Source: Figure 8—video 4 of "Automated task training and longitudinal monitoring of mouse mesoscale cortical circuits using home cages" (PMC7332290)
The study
Group-housed mice head-fix themselves in an automated home cage. They learn to withhold licking, wait for a vibration cue and a delay, then lick for water (go) or keep withholding (no-go), while the dorsal cortex is imaged through the intact skull.

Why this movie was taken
It covers one outcome, GO=-1: a no-go cue was given, the mouse licked in the response window, and no water followed. Mouse 8423 (tetO-GCaMP6s x CaMK-tTA); head-fixed trials averaged. Colour is GCaMP6 dF/F (scale -6 to 12, unit not printed), corrected with blue reflectance. The colour map differs between the first frame (blue-yellow) and last (blue-red), so compare values, not hues. Both hemispheres are shown; dark blue is masked. 64 x 64 pixels, window about 8.2 mm wide; maximum per 100 ms bin. Clock: -2.5 to 2.5 s; cue at 0 s, about 500 ms, marked by a red bar at the top. The caption says "go-cue", but the code means no-go.

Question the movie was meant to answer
How does cortical activity vary over time and area around the cue in these trials?

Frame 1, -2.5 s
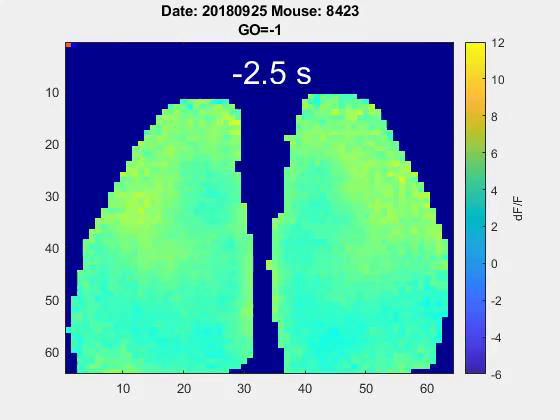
Excitatory neurons across the dorsal cortex of both hemispheres express GCaMP6s, which brightens when spiking and synaptic input raise their calcium. Each pixel therefore pools many cell bodies, dendrites and axons, probably weighted toward the superficial layers. Frontal and motor areas lie toward the narrow end, somatosensory cortex further back and laterally, and retrosplenial and visual areas at the rear. In other work, touch or vibration excites somatosensory cortex through the thalamus, then spreads to motor areas and across the callosum, while frontal-motor circuits help plan or suppress licking. Here a no-go vibration is about to test that route on trials where withholding fails and the mouse licks without reward.

At 2.5 s before the cue, the cortex sits broadly above its dF/F reference, by about 2.4 units on average, with no sharp focus. Signal is higher in frontal and lateral cortex, near 3, including a weak patch in probable somatosensory cortex of one hemisphere, and lower, about 1.5-2, in posterior and medial areas. This roughly bilateral gradient could reflect ongoing sensorimotor activity, such as whisking or posture, or residual blood signal. The printed bar does not match the image hues, so these values assume the map's own blue-to-red scale; taking the maximum of each bin also lifts the baseline, so the offset need not mean activation.

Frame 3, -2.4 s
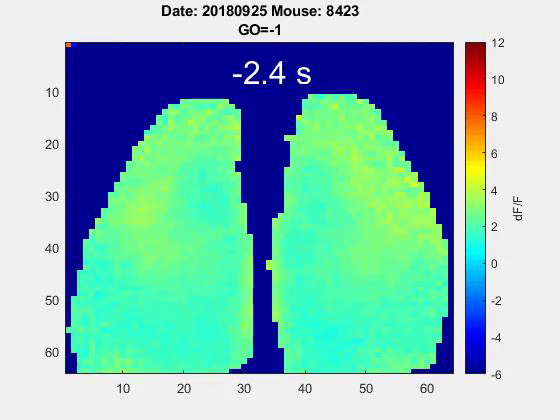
The cortex stays in the same moderately raised state, with no area switching on or off over this 100 ms. The same shallow, roughly bilateral gradient persists: excitatory neurons in frontal and lateral cortex, including probable somatosensory cortex, report about 3 dF/F units, and medial and posterior areas about 1.5 to 2. GCaMP6s decays over hundreds of milliseconds or more, so a pattern this stable over one bin is expected and cannot by itself separate steady ongoing activity from slow residual blood signal. The scattered brighter pixels along the lateral edge of one hemisphere differ from their neighbours and look like noise near the mask, where fewer photons are collected, rather than local firing.

The printed bar now fits the image hues, and the first frame gives nearly the same values on this scale, so its apparent difference is not a fall in calcium.

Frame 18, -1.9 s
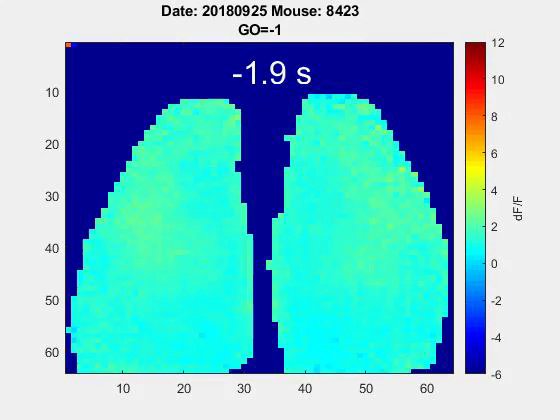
Excitatory activity across the dorsal cortex is settling toward a lower, more uniform level well before the cue. Over about 0.5 s, GCaMP6s falls steadily in both hemispheres: frontal and lateral cortex, including probable somatosensory cortex, drops from about 3-4 to roughly 2 dF/F units, while posterior and medial areas, already low, fall less, to about 1. The gradient therefore flattens, although a faint lateral somatosensory elevation remains.

The smooth decline, with no travelling front, fits slow GCaMP6s decay as neurons fire less, perhaps after earlier whisking, postural movement or licking gives way to stillness. In this task mice must withhold licking before the cue, but behaviour is not shown, and lower calcium need not mean active inhibition. A brighter strip along the posterior midline also fades; near the large midline vessels, imperfectly corrected blood signal could contribute.

This fall shows that the earlier offset was not simply a fixed baseline or a constant effect of taking the maximum.

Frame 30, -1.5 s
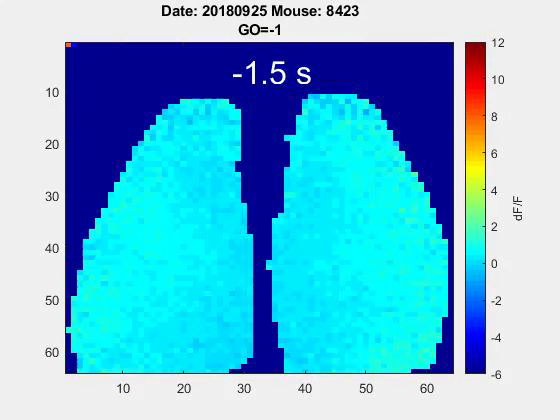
Excitatory activity keeps subsiding across both hemispheres, and the earlier frontal elevation is now gone. GCaMP6s falls from about 1-2 dF/F units to near 0-1, smoothly and almost everywhere at once. The lateral patches in probable somatosensory cortex fade into their surroundings, and medial cortex, including probable motor and retrosplenial areas, dips toward zero. Frontal cortex drops about as much as somatosensory cortex, to near 0.5, while lateral and posterolateral cortex stays marginally higher, near 0.7-0.8.

This broad, bilateral decline suggests a shared change in state or movement rather than a local circuit switching off. The same mouse's averages for rewarded hits, correct withholding and early licks fall in the same way at this time, so the decline belongs to the trial structure or its processing, not to the coming error. Less licking, whisking or postural movement while the mouse must withhold licking would probably reduce frontal-motor and somatosensory drive together; lower arousal or imperfect blood correction could also contribute. Zero marks the dF/F reference, not silence. No cue-preparatory rise is visible yet.

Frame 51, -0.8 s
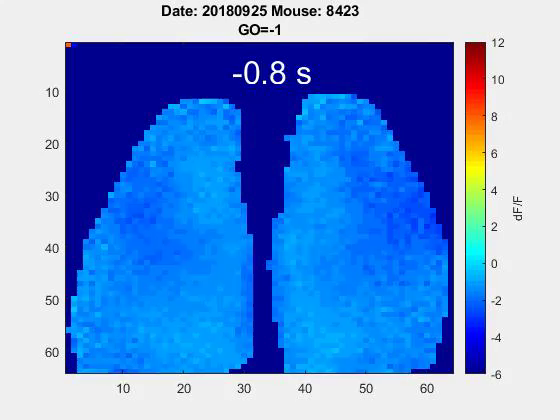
Excitatory activity keeps falling across both hemispheres and is now reshaping by area, with lateral cortex becoming the quietest. GCaMP6s first drops almost evenly from about 0.5 to slightly below zero. From about -1.1 s, a bilateral trough opens over probable somatosensory cortex and deepens to about -2 dF/F units, while medial motor and posterior cortex stay near -1. The gradient has thus reversed, since these lateral areas were among the most active at the start.

This selective loss fits waning sensory feedback from whisking, licking or limb movement as the mouse probably becomes stiller, though behaviour is not shown. The same trough forms before hits and before correct withholding in this mouse, so it does not mark an approaching error. Alternatively, a delayed rise in blood volume after the earlier activity could absorb light in the same areas if imperfectly corrected. Negative values mean below the reference, not silence or proven inhibition.

The continued fall means that the level at -1.5 s was not yet the pre-cue floor. No preparatory rise is visible.

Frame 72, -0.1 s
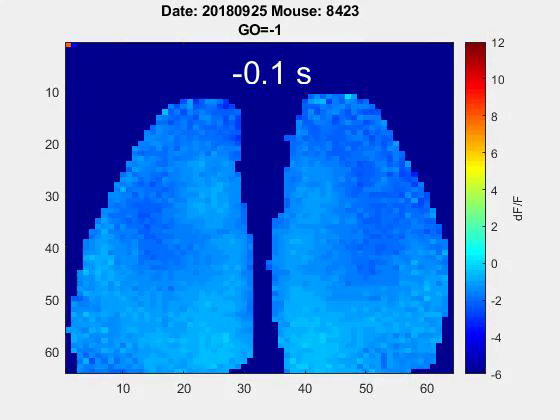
Excitatory activity bottoms out across the cortex and then turns slightly upward just before the cue. The average reaches its floor, about -1.7 dF/F units, between -0.6 and -0.3 s and recovers to about -1.4 by -0.1 s. Probable somatosensory cortex keeps its bilateral trough, about -2 to -2.5 at its deepest. Frontal cortex sinks from about -1.5 to near -2, while a more posterior medial motor patch dips only to about -1.5 and returns to near -1.2. Medial posterior cortex, probably retrosplenial and visual, edges up from about -1 to -0.6.

The floor fits the enforced no-lick wait, with little tongue, whisker or limb drive, though behaviour is not shown. The late upturn is small and could reflect rising arousal or expectation as the cue nears, or slow blood-volume recovery.

The same mouse's averages share this topography whether the trial ends in a hit, an early lick or correct withholding. The floor here is about one unit shallower than before correct withholding, but that offset depends on the dF/F reference. No frontal build-up precedes the cue, so these averages give no sign that the erroneous lick is already prepared, although sparse or deep activity could be missed.

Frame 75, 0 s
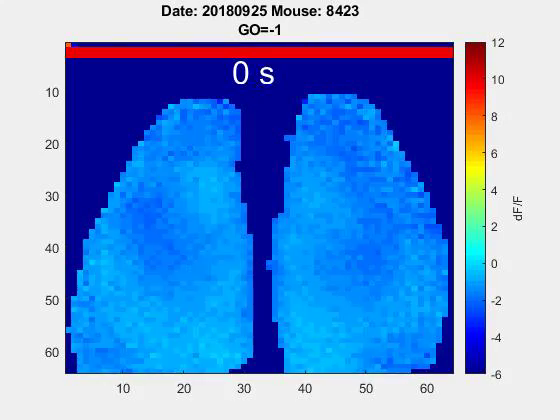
The cortex is still essentially in its low pre-cue state as the no-go vibration begins, with no focal sensory response yet. GCaMP6s edges up by only about 0.1 dF/F unit on average and by no more than about 0.3 in any region, most in frontal and lateral cortex. Probable somatosensory cortex keeps its trough in both hemispheres at about -1.7 to -2, and medial motor cortex is near -1.

In other work, touch reaches somatosensory cortex through the thalamus within tens of milliseconds, but GCaMP6s takes longer to brighten, so firing may have begun before the indicator shows it. The lift is no faster than the recovery that began about 0.3 s before the cue, so it most simply continues that recovery; a first trace of cue-evoked calcium cannot be excluded. Neither a sensory relay nor a lick-related motor rise can be claimed yet.

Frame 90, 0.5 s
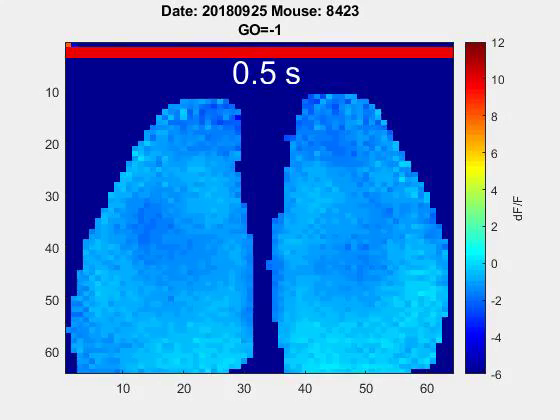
The no-go vibration has run for about 500 ms, yet it evokes only a weak, diffuse rise in cortical activity, with no somatosensory focus. GCaMP6s climbs over the posterolateral cortex of one hemisphere, from about -1.2 to -0.3 dF/F units, mostly by 0.3 s, while the matching area opposite changes little, near -0.9. The somatosensory troughs shallow slowly, to about -1.5 on one side and -1.2 on the other.

A sensory input, such as touch or the vibrator's sound reaching areas near auditory cortex, could drive the one-sided rise. However, correct withholding in the same mouse follows the same no-go vibration without this side difference, and hits and early licks lack it too. It is therefore not a consistent response to the cue; an asymmetric movement, arousal or sampling noise in this average remains possible. Vibration may also excite few neurons, or areas outside this view.

Medial motor cortex rises slightly to about -0.8 in both hemispheres, but frontal cortex lifts only briefly and stays near -1.5. No sustained frontal-motor build-up toward the erroneous lick is visible yet.

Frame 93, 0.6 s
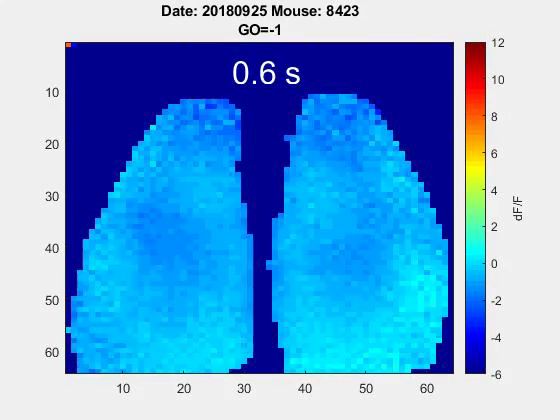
The cortex brightens slightly almost everywhere just as the no-go vibration ends, most along the lateral side of the hemisphere that was already rising. There GCaMP6s gains about half a dF/F unit: posterolateral cortex goes from about -0.3 to slightly above zero, and a similar lift extends forward along the lateral margin. The other hemisphere's posterolateral cortex, medial motor and posterior cortex gain about 0.2-0.4, and the somatosensory troughs shallow to about -1 to -1.3.

Because GCaMP6s lags firing, this probably reports activity late in the cue rather than a response to its end. Correct withholding in the same mouse shows a weak bilateral lift by this time after the same cue, so part of it may be cue-linked or shared recovery; the stronger one-sided part is not shared. That part could be lateral somatosensory or auditory-adjacent input or, farther forward, orofacial sensation from early mouth movement, though behaviour is not shown. One 100 ms step is small, and edge pixels are noisy, so this remains tentative.

Frontal cortex stays near -1.5, giving no clear motor build-up toward the lick.

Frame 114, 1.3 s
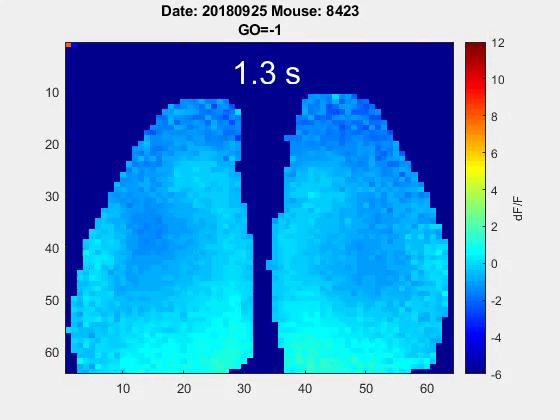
Activity shifts after the vibration from a one-sided lateral rise to a bilateral posterior one. The lateral GCaMP6s lift fades over about 0.3-0.6 s, back to roughly -0.5 to -1 dF/F units, so it was transient, though that does not identify its source. Meanwhile, medial posterior cortex, probably retrosplenial and visual, climbs in both hemispheres from near 0 to about 0.7-0.8, and above 1 at its brightest, with the steepest step in the last 100 ms.

A bilateral medial motor patch also becomes more distinct from about 0.8 s, reaching about -0.3. It could reflect growing movement-related or postural drive. Frontal cortex stays near -1.5 and probable somatosensory cortex near -1.3, then starts to fill in the last bin as nearly every area lifts a little, so strong lick-related activity is not yet evident.

The slow posterior rise is not unique to errors: a smaller one occurs when the same mouse correctly withholds, and a larger one before hits. It therefore probably reflects a shared change in arousal or anticipation as the response window nears. Residual blood signal near the large posterior vessels could also contribute, and behaviour is not shown.

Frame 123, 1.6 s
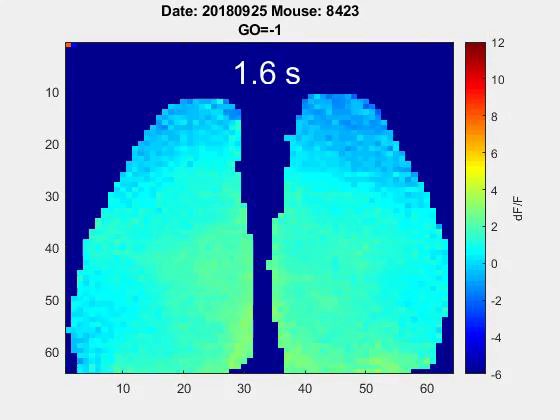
The cortex now switches from slow, regional drift to a fast, broad activation in both hemispheres. At 1.4 s, GCaMP6s concentrates along the posterior midline, probably in retrosplenial cortex. By 1.5 s the rise extends forward and laterally, and by 1.6 s most of both hemispheres reaches about 1-2.5 dF/F units, with up to about 3 near the posterior midline. Probable somatosensory cortex changes most: its long-standing trough fills from about -1 to near 1.3, and medial motor cortex rises with it, losing its separate patch. Frontal cortex lags but has begun to rise, to about -0.2 in one hemisphere and -0.7 in the other.

In other work, licking and its accompanying whisker and body movements engage much of dorsal cortex through motor commands, sensory feedback and arousal. The same mouse shows a similar posterior-weighted onset before reward delivery could be distinguished in hits, but stays low at this time when it correctly withholds. This supports lick-related movement, with the erroneous lick probably beginning around now, though behaviour is not shown. The acceleration after 1.5 s argues against slow blood recovery alone, although vessel signal or head motion may contribute. The midline-first order may also reflect averaging over variable lick times, so it need not trace the route of the lick command.

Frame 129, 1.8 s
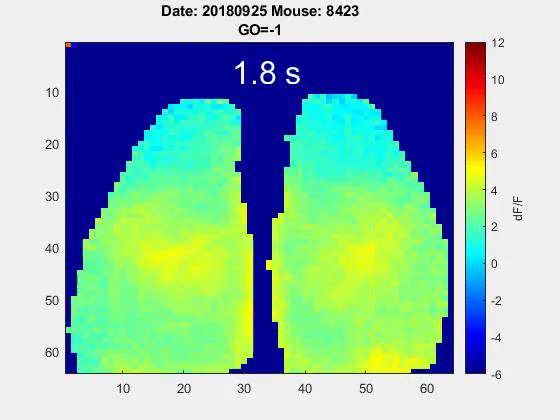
The cortical activation becomes strong and gains a sensory focus: probable somatosensory cortex in both hemispheres now joins the posterior midline as one of the most active regions. By 1.7 s, GCaMP6s forms matching patches near 3-3.5 dF/F units, probably over limb or trunk representations. By 1.8 s these reach about 4.5-5 and spread forward and laterally, perhaps toward forelimb or whisker areas. Their surroundings also climb, to about 3-4, so a local increase rides on a cortex-wide one. A smaller patch brightens in the rear lateral cortex of one hemisphere, probably lateral visual cortex, to about 4.5.

The vibration ended more than a second earlier, making a direct touch response unlikely. In the same mouse, rewarded hits and unrewarded early licks also light a matching pair of foci, whereas correct withholding shows none by this time. Bilateral feedback from licking and accompanying limb, whisker or postural movement therefore fits best, with motor and arousal signals probably adding to it, though behaviour is not shown.

Frontal cortex keeps rising in both hemispheres, to about 1-1.5, but remains lowest. This lag does not exclude an earlier lick command from sparse or deep neurons. The rapid gain and matched foci strengthen the case for neural activation, although vessel signal may still contribute along the midline.

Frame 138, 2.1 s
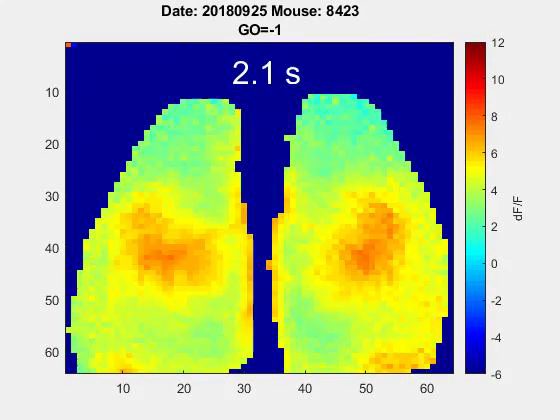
The cortical activation is now dominated by somatosensory cortex, as probable limb areas keep gaining in both hemispheres. GCaMP6s there climbs from about 5 to 7-7.5 dF/F units, in smaller steps each bin. Each focus grows an arm forward and laterally, probably toward forelimb or whisker representations, possibly as far as orofacial cortex. Their surroundings rise less, to about 4-5. Rear lateral cortex, probably visual, forms a second, smaller pair of patches near 5-6.

Sustained sensory feedback from licking and accompanying limb or whisker movement would produce this bilateral pattern. Successive licks could build calcium because GCaMP6s decays slowly, though behaviour is not shown. Since no water follows, reward consumption cannot explain the gain. The foci are stronger than in the same mouse's hits or early licks, where somatosensory cortex reaches only about 4 at this time, so limb or body movement may be especially vigorous here.

Frontal cortex also rises, to about 2.5-3, mostly as part of the shared increase; no separate frontal focus forms. Medial posterior cortex, probably visual and adjacent retrosplenial, which led the earlier slow rise, slows and levels off near 3.5-4. This divergence suggests a separate earlier process, perhaps arousal, and argues against one global blood or motion artefact, although the bright midline strip may still include vessel signal.

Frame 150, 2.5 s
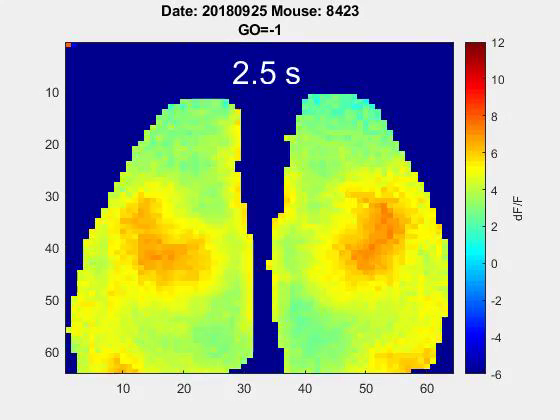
Somatosensory activation peaks and begins to ease, while the rest of the cortex stays raised. GCaMP6s in the paired foci reaches about 7.5-8 dF/F units at its brightest at 2.2-2.3 s, then slips to about 7 by 2.5 s. In both hemispheres the probable limb part fades by about 0.6-0.7, more than the forward, lateral arm (0.2-0.3), which may mean forelimb, whisker or orofacial feedback outlasts hindlimb or trunk movement. The rear lateral patches, probably visual, peak with them at about 6-7 and ease too.

The plateau probably reflects licking or body movement that is slowing, or varies in timing across trials, with slow GCaMP6s decay holding the signal up; behaviour is not shown. Frontal cortex edges up to about 3 and stays lowest, so these averages show no frontal lead. In the same mouse's hits and early licks, frontal cortex stands higher at 2.5 s, near 5 or above. Medial posterior cortex slips to about 3-3.5, and the midline strip fades to about 4.5, possibly as vessel signal or retrosplenial drive wanes.

Overall, activity falls before the cue, responds weakly to vibration, then becomes broad and strongly somatosensory during the probable erroneous lick. Correct withholding in this mouse climbs back only to about zero by 2.5 s, which ties the large rise to the lick or its movements. The movie ends before recovery, and these averages cannot show what caused the error.

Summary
Excitatory neurons across the dorsal cortex report pooled calcium through GCaMP6s, which lags and outlasts firing. Activity starts modestly raised, about 3 dF/F units frontally and laterally at -2.5 s, and subsides to about 0-1 by -1.5 s. Probable somatosensory cortex then sinks to about -2 to -2.5, and the whole cortex turns slightly upward from -0.3 s. Hits, early licks and correct withholding in the same mouse show the same fall, which fits a mouse becoming still while withholding licks but does not predict the error.

The no-go vibration (0-0.5 s) evokes only a weak, mainly one-sided posterolateral rise. Posterior medial cortex climbs slowly in both hemispheres until 1.3 s. From 1.4-1.6 s, activation spreads through most of both hemispheres, with frontal cortex lagging. Bilateral somatosensory foci emerge by 1.7 s, peak near 7.5-8 at 2.2-2.3 s and ease to about 7 at 2.5 s. Sensory feedback, motor drive and arousal around the erroneous lick probably combine here, but behaviour is not shown and residual blood signal or movement artefact may contribute.

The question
The movie answers this partly. It clearly shows when and where averaged activity changes: a widespread pre-cue fall (-2.5 to -0.4 s), a somatosensory trough still visible at 0.5 s, broad posterior-weighted activation at 1.6 s, and paired somatosensory foci with lower frontal signal at 2.5 s. Activity therefore varies far more after the vibration than during it.

The companion averages help with meaning. After the same no-go cue, correct withholding climbs back only to about zero by 2.5 s, while hits and early licks both develop similar paired somatosensory foci. The late activation therefore goes with licking and its movements rather than with the cue or with water. Lick times, body movement and trial-to-trial spread are absent, so why withholding failed remains unresolved, and recovery lies beyond the last frame. In other work, widespread activity before delayed licking largely tracked whisker, jaw and tongue movements, leaving a focal frontal signal once these were accounted for (PMC8285666); a raw average like this cannot make that separation.

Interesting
1. Probable somatosensory cortex holds both the pre-cue trough and the late peak, and that peak is higher than in either lick comparison (about 7 against 4-5), while frontal cortex ends lower (about 3 against 5 or more). Vigorous limb or body movement during unrewarded licking could explain this (moderate confidence), although trial number, lick timing or blood signal could contribute. GFP signals alone can rival sensor signals in such imaging (PMC12119086). Test by aligning trials to video-tracked licking and limb movement, and by repeating them in GFP mice.

2. Posterior medial cortex rises before the broad activation, then levels off near 3.5-4 while somatosensory cortex keeps climbing. A smaller rise also occurs in correct withholding, so an arousal or anticipation signal independent of licking is possible (low to moderate confidence). Test with pupil tracking, single-trial lick alignment and separate reflectance maps, and by varying the cue-to-response delay.

3. Posterolateral cortex rises weakly in one hemisphere during the vibration, but this side difference is missing from correct withholding after the same cue and from both go-cue averages, so it is probably not a regular cue response (low confidence; edge pixels are noisy). Separate rear lateral patches, probably visual, reach about 6-7 in both hemispheres at 2.2-2.3 s, perhaps from movement-related input. Test with more error trials, sound-only trials and sensory mapping in a wider view.

